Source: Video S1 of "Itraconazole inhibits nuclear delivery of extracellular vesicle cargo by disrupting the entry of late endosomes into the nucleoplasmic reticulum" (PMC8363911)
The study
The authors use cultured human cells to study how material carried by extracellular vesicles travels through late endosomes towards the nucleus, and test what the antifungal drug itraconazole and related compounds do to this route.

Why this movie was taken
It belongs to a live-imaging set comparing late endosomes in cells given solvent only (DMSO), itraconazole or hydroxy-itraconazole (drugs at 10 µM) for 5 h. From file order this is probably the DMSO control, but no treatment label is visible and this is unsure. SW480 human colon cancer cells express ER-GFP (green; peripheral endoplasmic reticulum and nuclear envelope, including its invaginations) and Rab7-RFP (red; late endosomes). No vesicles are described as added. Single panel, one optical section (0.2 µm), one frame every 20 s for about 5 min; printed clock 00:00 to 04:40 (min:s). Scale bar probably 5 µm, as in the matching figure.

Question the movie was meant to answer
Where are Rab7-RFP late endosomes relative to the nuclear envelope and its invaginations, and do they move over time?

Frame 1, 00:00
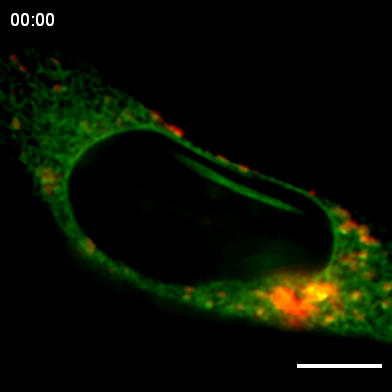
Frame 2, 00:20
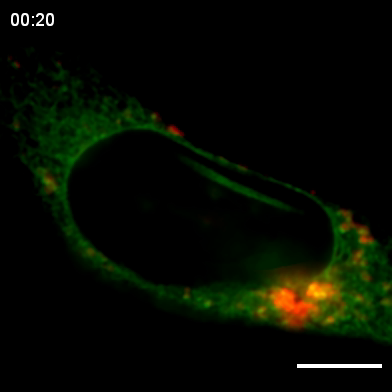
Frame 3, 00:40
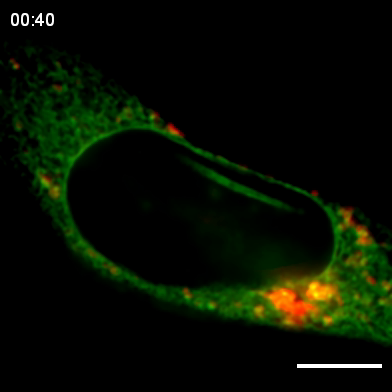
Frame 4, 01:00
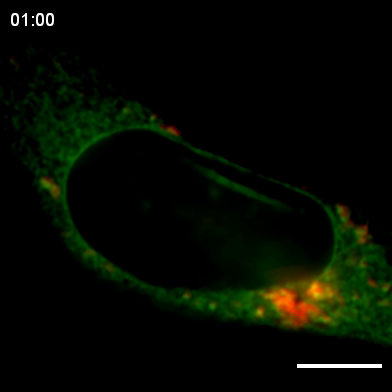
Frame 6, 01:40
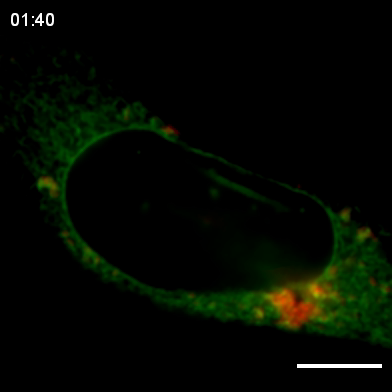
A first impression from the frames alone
An ER-GFP dot emerges where the supposedly artefactual intranuclear Rab7 patch has been since the start. Seen: the faint Rab7-like patch is visible from the first frames, and from about frame 12 a compact ER-GFP dot appears at the same place within thumbnail precision. It is clear in frames 13-15. The notes called the patch an image residue because it neither moves nor bleaches. Inference: a residue has no reason to coincide with an ER structure. The patch could instead be blur from a stationary late endosome held in or near an envelope invagination, with approach to focus offsetting bleaching. Autofluorescence, or a chance overlap with a fixed-pattern artefact, remains possible. If real, this is the only candidate in this cell for the Rab7-in-invagination arrangement the study concerns.

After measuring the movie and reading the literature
Frozen red smudge beside a nuclear membrane dot
In one cell, a faint red smudge inside the nuclear outline lies close to a green membrane dot that comes into focus, but it does not fade or follow brightness changes as the labelled endosomes do, so it is most likely a fixed image residue rather than an endosome held in a nuclear fold.

What cannot be settled comes first. There are no raw channels, no z-stack and no unlabelled cell, and no other movie offers clean pixels at this position. Everything below concerns one patch in one cell.

The first reader saw a faint red patch near the middle of the nucleus and a green ER dot arriving there, and proposed a late endosome held in an envelope fold. Both objects exist. The patch is visible in 15 of 15 frames, about 13 counts high and 2 µm long. The dot is not new at frame 12: it is a blur at this place in frame 1 and sharpens, as other points do, while focus drifts towards the nuclear surface, where an ER network shows by frame 15. Core and dot are about 0.2 µm apart.

The patch does not behave like Rab7-RFP. The main Rab7 cluster loses about 60% of its signal and matched dim red pixels about 80%; the patch goes from 6.2 to 5.7. At three abrupt brightness changes, other dim red pixels respond and the patch does not.

Its core does narrow and brighten late, as an endosome coming into focus would. But an unchanging patch, combined with the real green frames and stored with ordinary colour subsampling, narrows almost as much and reproduces about half to two thirds of the brightening. The remaining few counts are unexplained by that model, and the patch also dips by up to 31% in its tail in frames 3-5. These count against a perfectly fixed residue.

The file is unreliable here: in frames 1, 2 and 6 this part of the nucleus is bit-identical while the cell around it changes, which happens in none of five other movies. Re-encoding tests did not turn a bleaching patch into a constant one, so the constancy was probably in the images before compression. A background, stray-light or processing residue is my inference; its origin is not shown.

Nearness to a dot is weak evidence: up to 8% of the nucleus lies within 3.2 px of one, and the pair was chosen after being seen.

The cell matches the itraconazole row of Figure 5d, so this is Video S3, not the control. The authors report no Rab7-RFP in folds under this drug. A real endosome would be one exception, but this file cannot carry that claim. Rab7 endosomes in folds, including a stationary one, are already known.

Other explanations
(a) Out-of-focus, stationary Rab7-RFP late endosome in or under an envelope fold, bleaching offset by approach to focus: about 12%. For: closeness to an ER point from frame 1; red core narrows and peaks late; small unexplained part of that rise; such endosomes are known. Against: bleaching and all 3 brightness jumps would have to be cancelled; most of the narrowing comes from green bleed; away from the dot, intensity stays at 0.88-1.05 of frame 1.
(b) Static autofluorescent body: about 10%. For: could resist bleaching. Against: should follow the jumps if they are illumination or display gain, and change with focus. Cause of the jumps unknown; no unlabelled cell available.
(c) ER-GFP bleed makes the whole patch: about 3%. It explains most of the late rise. Against: with the patch removed and frames re-encoded, little red appears there early, and the tail has no green counterpart.

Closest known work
Nearest: PMC5362417 (opened, passages): Rab7-RFP late endosomes inside SUN2-marked envelope invaginations, in transverse and longitudinal sections with z-series. Same proposed arrangement; differs in having an envelope marker and 3D data.
PMC8363911 (source, opened): Rab7-RFP in folds in control and H-ICZ cells, one stationary (Figure S5d); not detected with ICZ. Differs: this is an ICZ cell.
PMC10415338 (opened, passages): same VAP-A/ORP3/Rab7 route for HIV-1; ICZ blocks Rab7 binding.
PMC12224920 (opened, passages): review of the route and the ICZ block.
PMC7563309: only the search entry read.
Left as new: nothing established; only a possible single exception under ICZ.

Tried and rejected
Codec persistence of a bleaching or first-frame-only patch: not reproduced with libx264 at six settings. A first simulation averaged over a wider box looked flat at crf 28; the tail measure in a check did not bear this out. No simulated encode made both frame 2 and frame 6 identical to frame 1.
My earlier claim that the patch fails to sharpen was wrong as a raw measurement: its core narrows 7.0 to 4.2 px. The control then showed that an unchanging patch narrows almost as much, because of green bleed.
Fixed camera position: not testable. Drift: 2 px or less for patch and for the tracked dots with usable centroids, so uninformative. Figure 5d as an independent pixel copy: too compressed.

